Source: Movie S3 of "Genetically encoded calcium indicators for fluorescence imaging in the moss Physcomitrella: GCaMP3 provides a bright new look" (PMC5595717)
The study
The authors make stable transgenic lines of the moss Physcomitrella patens that express fluorescent calcium sensors (YC3.6 or GCaMP3), and test the sensors in living protonemal cells under salt stress and mechanical stimulation.

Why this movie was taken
It is the mechanical stimulation test. Cells are touched with a round-tipped glass microprobe on a motorized micromanipulator. They express GCaMP3 (green, brighter when calcium rises) and a red fluorescent protein, RFP (magenta, an internal reference that does not sense calcium). Six labelled panels show the same field: top row, brightfield (BF), GCaMP3, BF & GCaMP3; bottom row, RFP, GCaMP3 & RFP, BF & GCaMP3 & RFP. Scale bar 100 µm. The printed clock runs from 00:00 to 54:14, probably min:s (the format the paper gives for another figure panel; not labelled here). The times and number of touches are not stated.

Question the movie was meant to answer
Does the GCaMP3 signal change when cells are touched, and if so where, for how long, and does the RFP signal change too?

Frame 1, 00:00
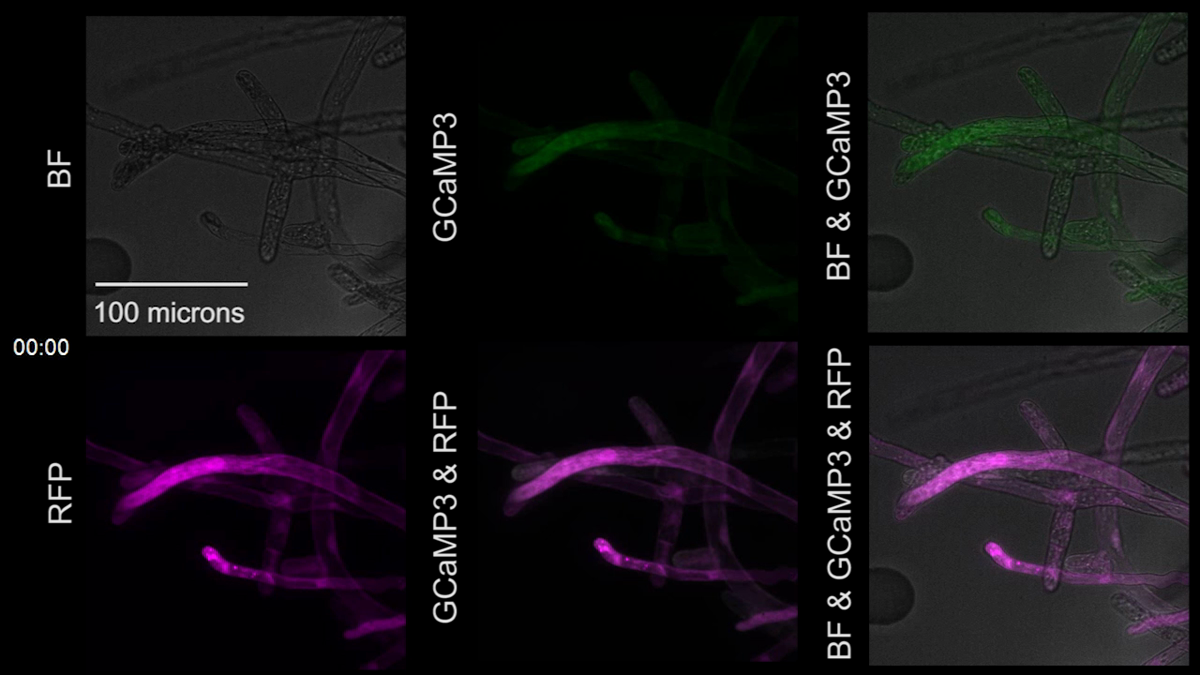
These are protonemal filaments of moss, chains of single cells that elongate at their apical cells and branch from cells behind them. Each walled cell holds a thin layer of cytoplasm, packed with chloroplasts that give the grainy brightfield texture, around a large vacuole. Plant cells normally keep cytosolic calcium low, near 100 nM, by pumping it out to the wall and into internal stores. In other plant cells, touch strains the wall and membrane and lets calcium in through channels, some probably mechanosensitive, before pumps restore the resting level. GCaMP3 brightens when calcium binds its calmodulin domain, whereas RFP should follow only the amount of protein and cytoplasm, so a calcium rise should change GCaMP3 alone.

At the start the cells look unstimulated. GCaMP3 is dim, with no local flare, and is strongest in the arching filament, which is also rich in RFP, so this difference probably reflects expression or cytoplasmic thickness rather than raised calcium. The short curved tip below is bright in RFP but modest in GCaMP3, so brightness between cells cannot be read directly as calcium; each cell needs its own baseline. The dark rounded body clear of the filaments is probably the microprobe, not yet touching any cell.

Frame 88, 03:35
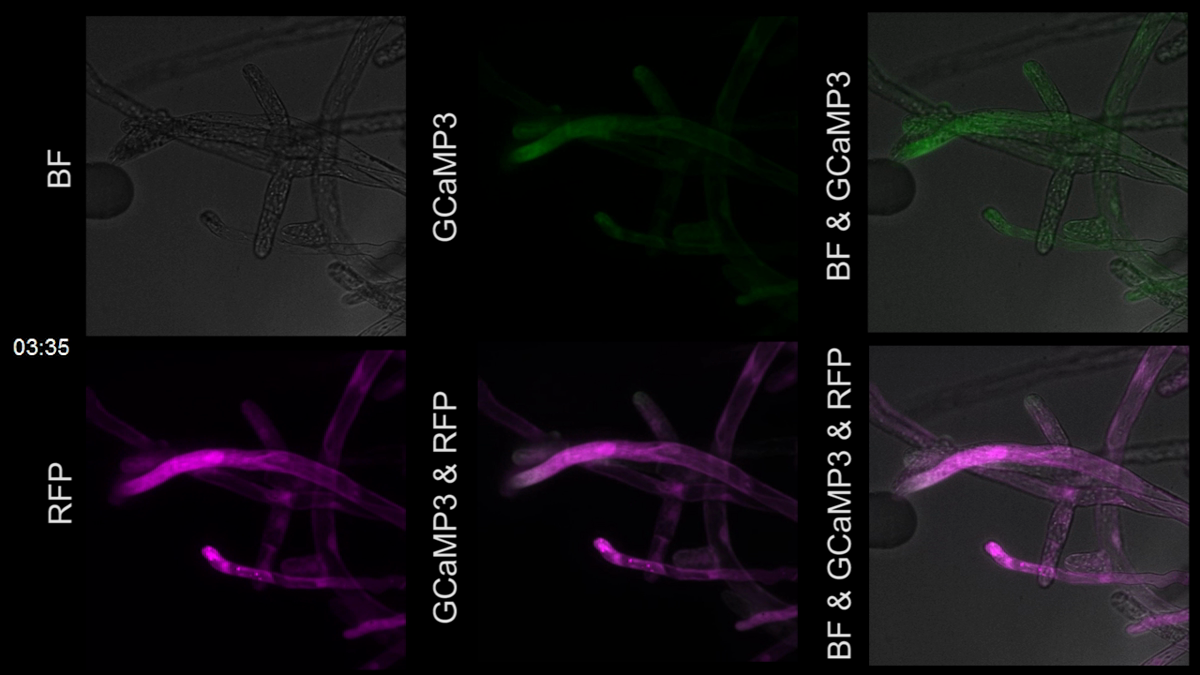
The touched cell now raises its cytosolic calcium near the point of contact. The dark body is confirmed as the microprobe: it stays clear of the cells until about 02:32, reaches the free end of the arching filament by about 02:45 to 02:57, and by 03:35 is pressing on it and has pushed it aside. GCaMP3 brightens just behind that end until it is about 1.6 times its resting level relative to RFP, while RFP there hardly changes. Bending and defocus should affect both proteins, so a real calcium increase is the better explanation.

Deforming the wall and membrane probably opens calcium channels, but the movie cannot separate entry from outside from release by internal stores. A slight rise is already visible at 02:20 to 02:32, before clear contact, so an unseen first brush or a spontaneous start cannot be excluded. The curved tip below shows no clear response, arguing against a field-wide signal. The short upright branch is slightly brighter in GCaMP3, but it has also shifted, so spread to it is unproven.

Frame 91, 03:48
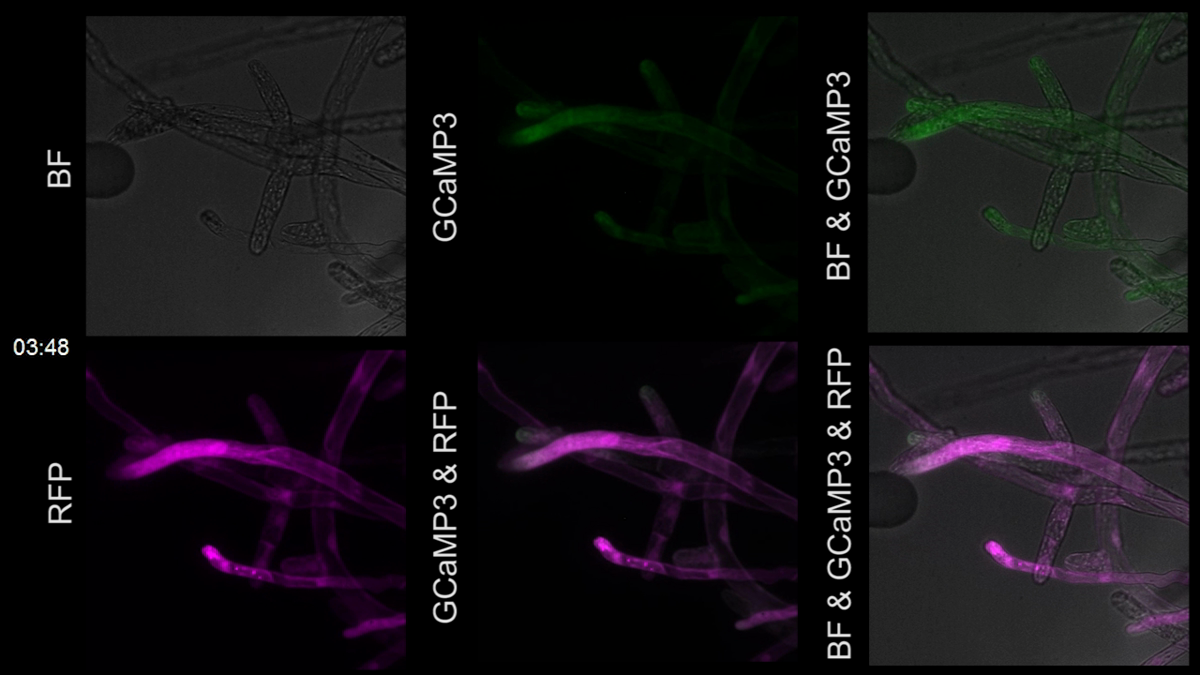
The touched cell holds its calcium raised while the microprobe presses harder. The filament has been pushed further aside since 03:35, yet GCaMP3 behind its free end stays as bright relative to RFP as 13 s earlier, about 1.6 times rest. The extreme tip is blurred in both signals, so defocus rather than falling calcium explains its dimness. Calcium entry or release is therefore probably still balancing removal by pumps, although the movie shows neither channels nor pumps.

The raised stretch is confined to the pressed end; the RFP-rich stretch further back keeps its resting balance, so the signal has not spread visibly along the filament. The short cell beside the contact and the upright branch both look GCaMP3-rich relative to RFP at their tips. Both also moved as the filaments were pushed, so a response of their own remains possible but unproven. The curved tip below stays steady in both signals, again arguing for a local response.

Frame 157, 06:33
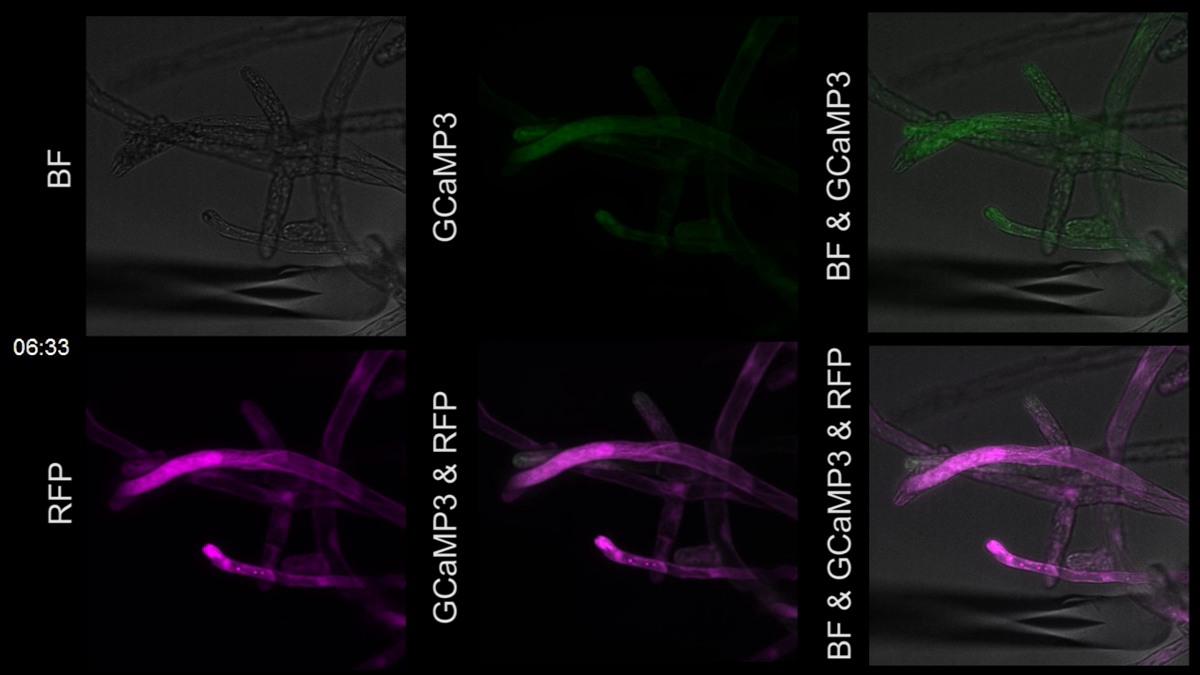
The touched cell settles back to its resting calcium once the load is gone. As the microprobe moves off, by about 04:14, the bent filament springs back, as expected of an elastic wall stretched over a turgid cell. GCaMP3 behind the free end stays near its peak relative to RFP until about 04:39, then falls to rest by about 05:43 while RFP holds. The sensor is therefore intact, and calcium is probably pumped out or into stores over about a minute.

The RFP-poor short cell beside the old contact then brightens briefly at its tip, at about 05:56 to 06:08, with RFP steady and the microprobe far away. This is a small local calcium rise of its own, either a late after-effect of the push or spontaneous.

From 06:20 the microprobe reaches the filaments at the lower edge, and by 06:33 it pushes them aside. Those cells lose GCaMP3 and RFP from their former position together, which fits displacement rather than a calcium change, and no flare is visible there yet. The curved tip shows no GCaMP3 rise.

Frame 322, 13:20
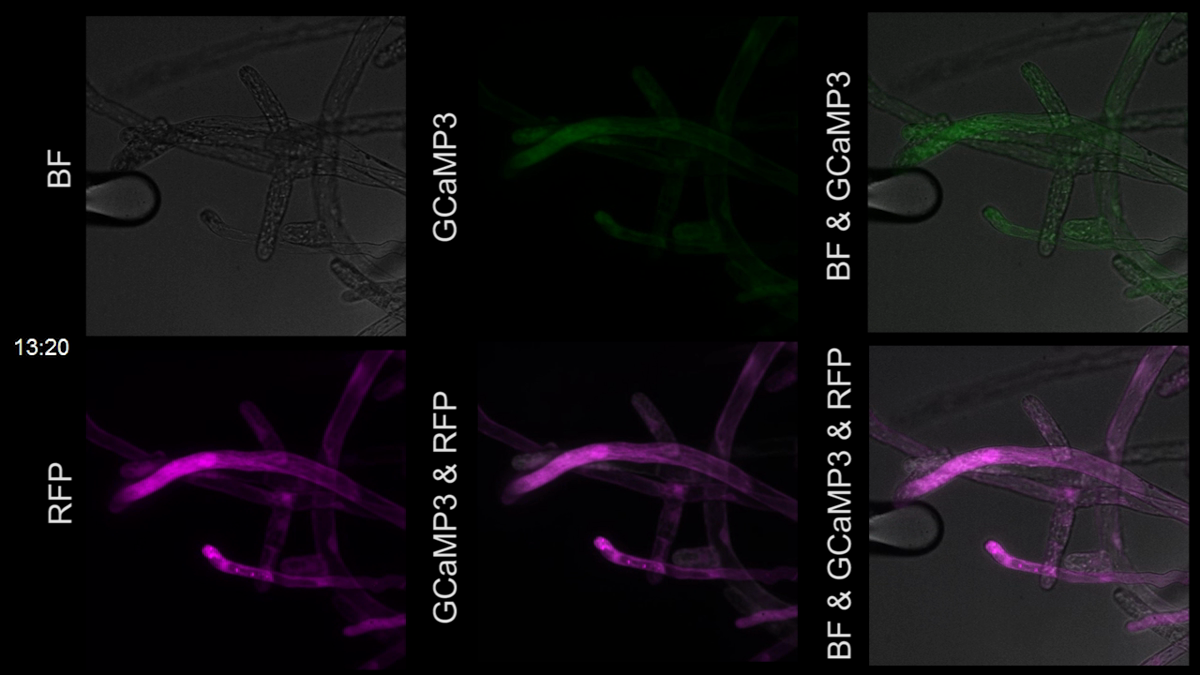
Touch now raises calcium in several cells near the lower edge. A pressed cell there brightens at 06:59, while the microprobe is still against it, and peaks at 07:11 as it springs free, with GCaMP3 about five times its resting level relative to RFP. RFP only returns to its former level, so displacement is a poor explanation. The signal clears by about 08:03, within a minute of the peak.

At 07:50 to 08:03 the microprobe pushes the stubby cell and the curved filament. The stubby cell brightens modestly at the end nearest the probe, and the curved filament's basal stretch rises after release, peaking near 08:28 and fading by 09:06.

The microprobe then sits beside the lower-edge cells, and a wide cell there rises slowly to about three times rest at 11:14, with RFP flat, recovering by 12:43. Around 11:00 the probe also lifts the curved filament and the downward-pointing branch. The branch tip brightens after release, at 11:39 to 12:04, but the curved tip does not, so being moved is not enough. By 13:20 the microprobe is beside the arching filament's free end again, with no new rise there yet.

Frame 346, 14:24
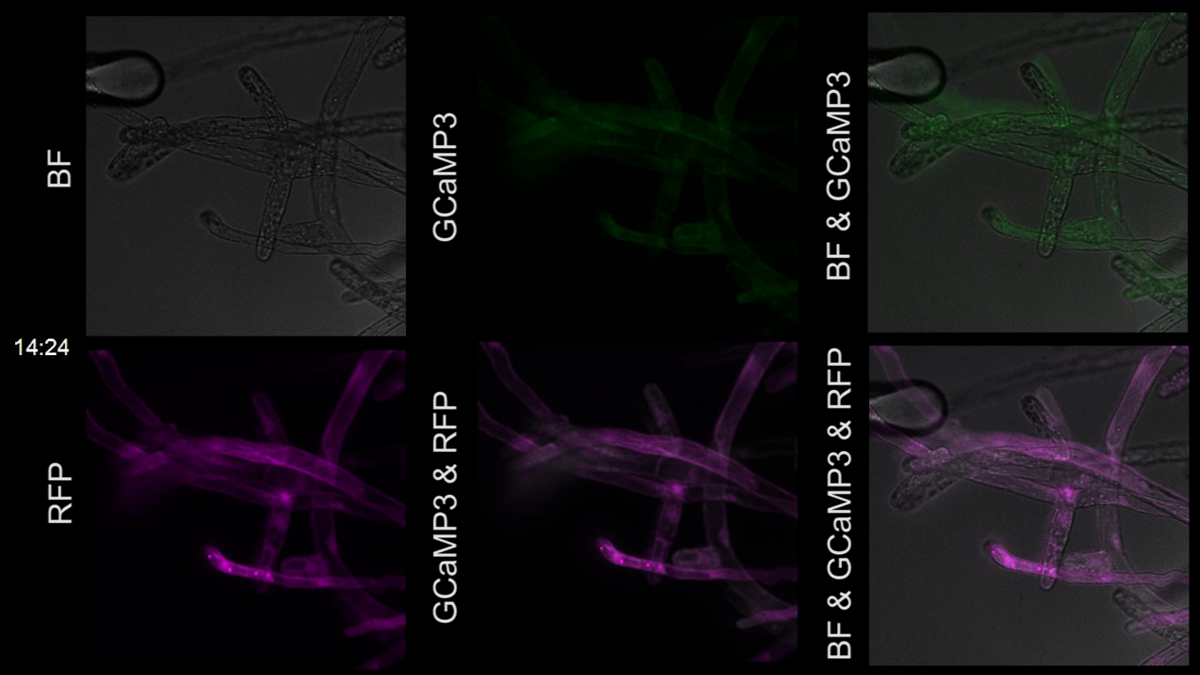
The arching cell has been pressed a second time, but no clear calcium flare is visible. The microprobe meets its free end by 13:45, stays against it through 14:11, and has moved off by 14:24. Over that contact GCaMP3 and RFP fade together, and by 14:24 both are only a haze at the tip. A calcium change alone would not remove RFP, so the cell was probably pushed out of the focal plane. At 14:24 fluorescence and brightfield also disagree on where the upright branch lies, as if recoil happened between exposures.

Cytoplasm leaking from a damaged cell is the alternative. The end keeps its shape in brightfield, so rupture is not evident; RFP returning once the cell settles would argue against it. The haze looks slightly GCaMP3-rich, but with both signals falling, a small calcium rise could be hidden or mimicked. The curved tip stays steady, so the fading is local rather than field-wide bleaching.

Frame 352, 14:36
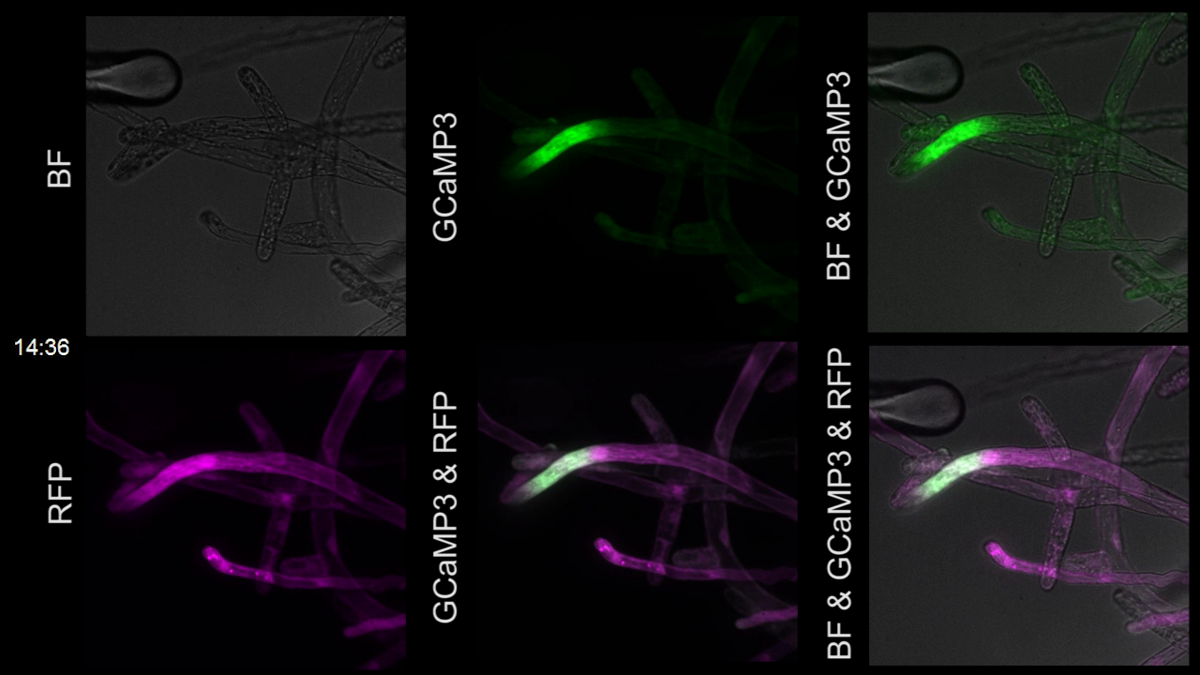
The arching cell now mounts its strongest calcium rise so far, seen as it recoils rather than while it was pressed. Within 12 s of 14:24, with the microprobe clear, the filament is back in focus and GCaMP3 blazes along the stretch behind its free end, nearly four times its resting level relative to RFP. RFP returns there only to its usual level, so the earlier fading was mainly displacement and cytoplasmic leakage is unlikely. Refocusing alone would restore both signals in proportion, so calcium has risen.

The rise may have begun during contact, hidden by defocus, or been triggered by the membrane strain of release. The flare occupies the RFP-rich end of the filament and fades out just short of the point where RFP itself steps down. That step probably marks a cross-wall between two cells with different amounts of protein, and the flare may still be spreading toward it. The signal is weaker at the blurred extreme tip. The upright branch and curved tip stay dim, so the response remains local.

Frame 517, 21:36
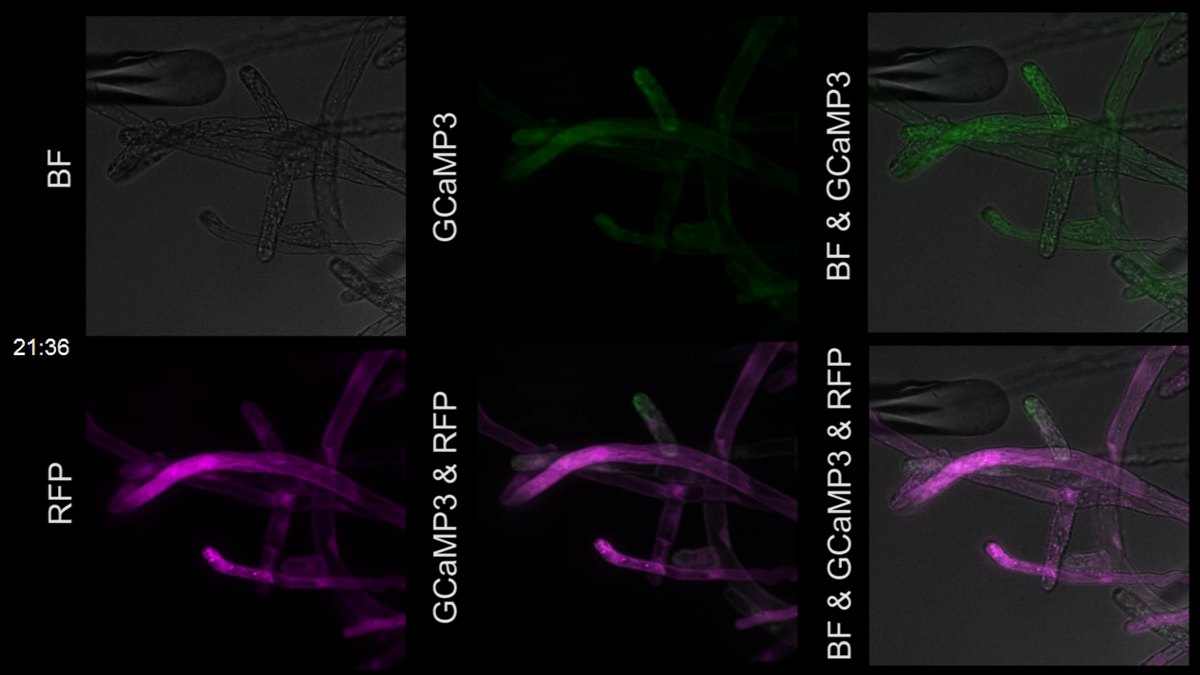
The arching cell clears its large calcium rise, and the short upright branch raises its own after being touched. The flare peaks at about 14:50, halves by 15:28 and is near rest by 16:06 while RFP holds. From 14:50 to 15:28 its inner edge stays exactly where RFP steps down, so it is probably a cross-wall that confines the rise to one cell. The filament reaching the group from the opposite side, pushed in the same touch, also flares, peaking at 15:14.

The base of the tall filament roughly doubles its GCaMP3 between about 15:02 and 16:31, with steady RFP and no contact. This could be spontaneous, or follow the microprobe's first light contact with the nearby branch.

The branch itself ignores those light contacts. After a firmer press at 19:42, its tip brightens from about 20:08 and triples by 20:33 while its base stays at rest. The probe bends it again at 20:46 to 21:24; the tip dims partly, then peaks again at 21:36 as the probe leaves, now with the middle raised too. RFP follows only the bending, so calcium has probably risen as a delayed or release-linked touch response.

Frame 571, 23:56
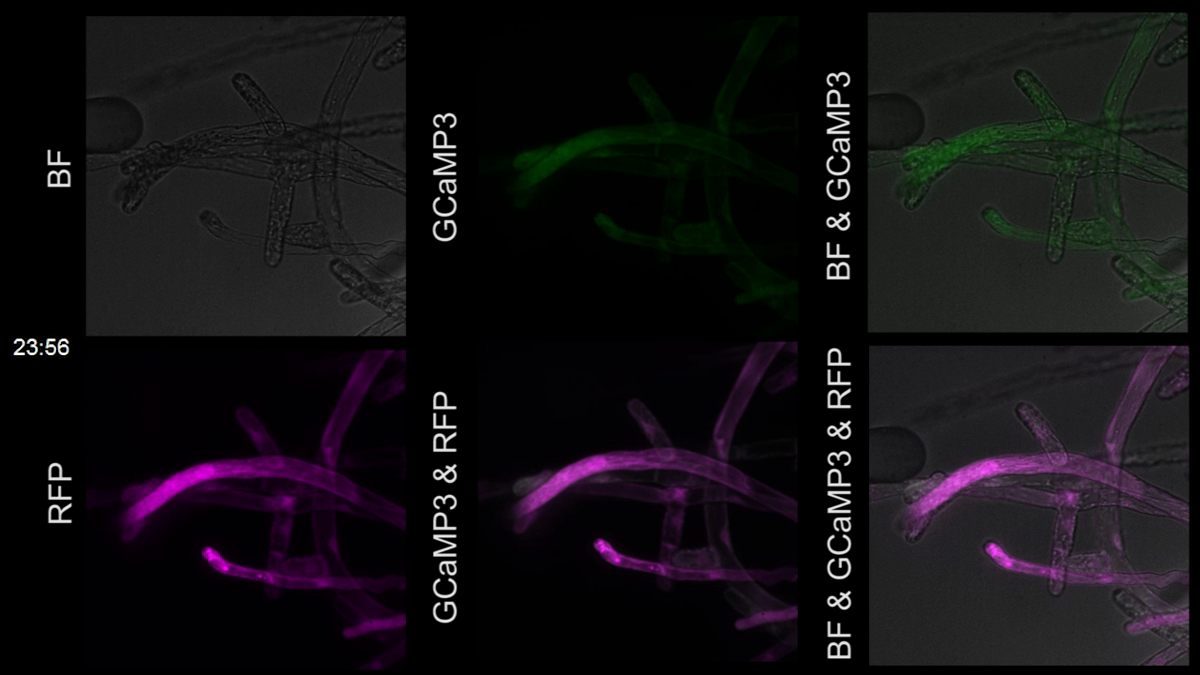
The short upright branch probably carries its calcium rise from tip to base, then clears it. GCaMP3 peaks at the tip near 21:36, while the base peaks at about 22:14 as the tip dims, so the rise crosses some 30 µm at roughly 0.7 µm/s. RFP changes much less, so moving cytoplasm or a focus change is unlikely. A travelling signal would mean neighbouring regions trigger release or entry in turn while pumps restore the rest behind; separate local rises are possible. In other moss filaments, waves can also start at the apical tip and travel back [PMC12944216]. The signal is near baseline by 23:05 and does not visibly pass into the arching filament.

The microprobe presses the arching group at about 22:14 to 22:39, after the branch had brightened, so that push did not start the rise. After it lifts away, the filament from the opposite side brightens from 23:18 to 23:44, nearly threefold relative to RFP, another rise after release. By 23:56 the probe is bending the group again, with no GCaMP3 flare in the arching cell. Deformation therefore does not always produce an immediate visible response.

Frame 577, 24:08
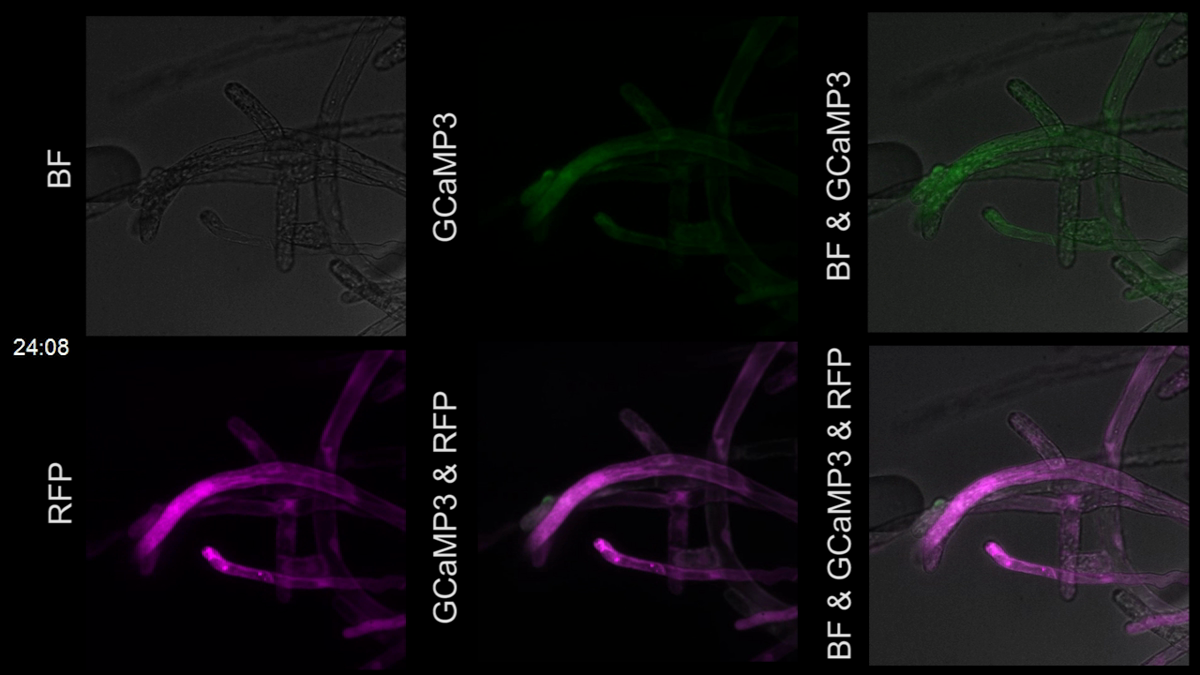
The arching filament is taking more load but still shows no clear calcium flare. Over these 12 s the microprobe pushes its free end further inward and the bend steepens. The upright branch tilts and the downward-pointing branch shifts, while the curved tip stays put, so the force travels through connected or touching filaments well beyond the contact.

GCaMP3 looks slightly brighter in the bent stretch, but RFP is strong there too and the merge remains RFP-dominated, so thickness or focus could account for it. The short cell beside the contact looks more GCaMP3-rich at its tip, without a matching RFP gain. That could be the start of a local calcium rise in the cell being squeezed most directly, but it is small and the cell has moved.

Strain may still be below the threshold for channel opening, or the channels may respond more to its rate or release, as the flare during recoil at 14:36 hinted. The upright branch stays dim despite being displaced, so movement alone again gives no visible response.

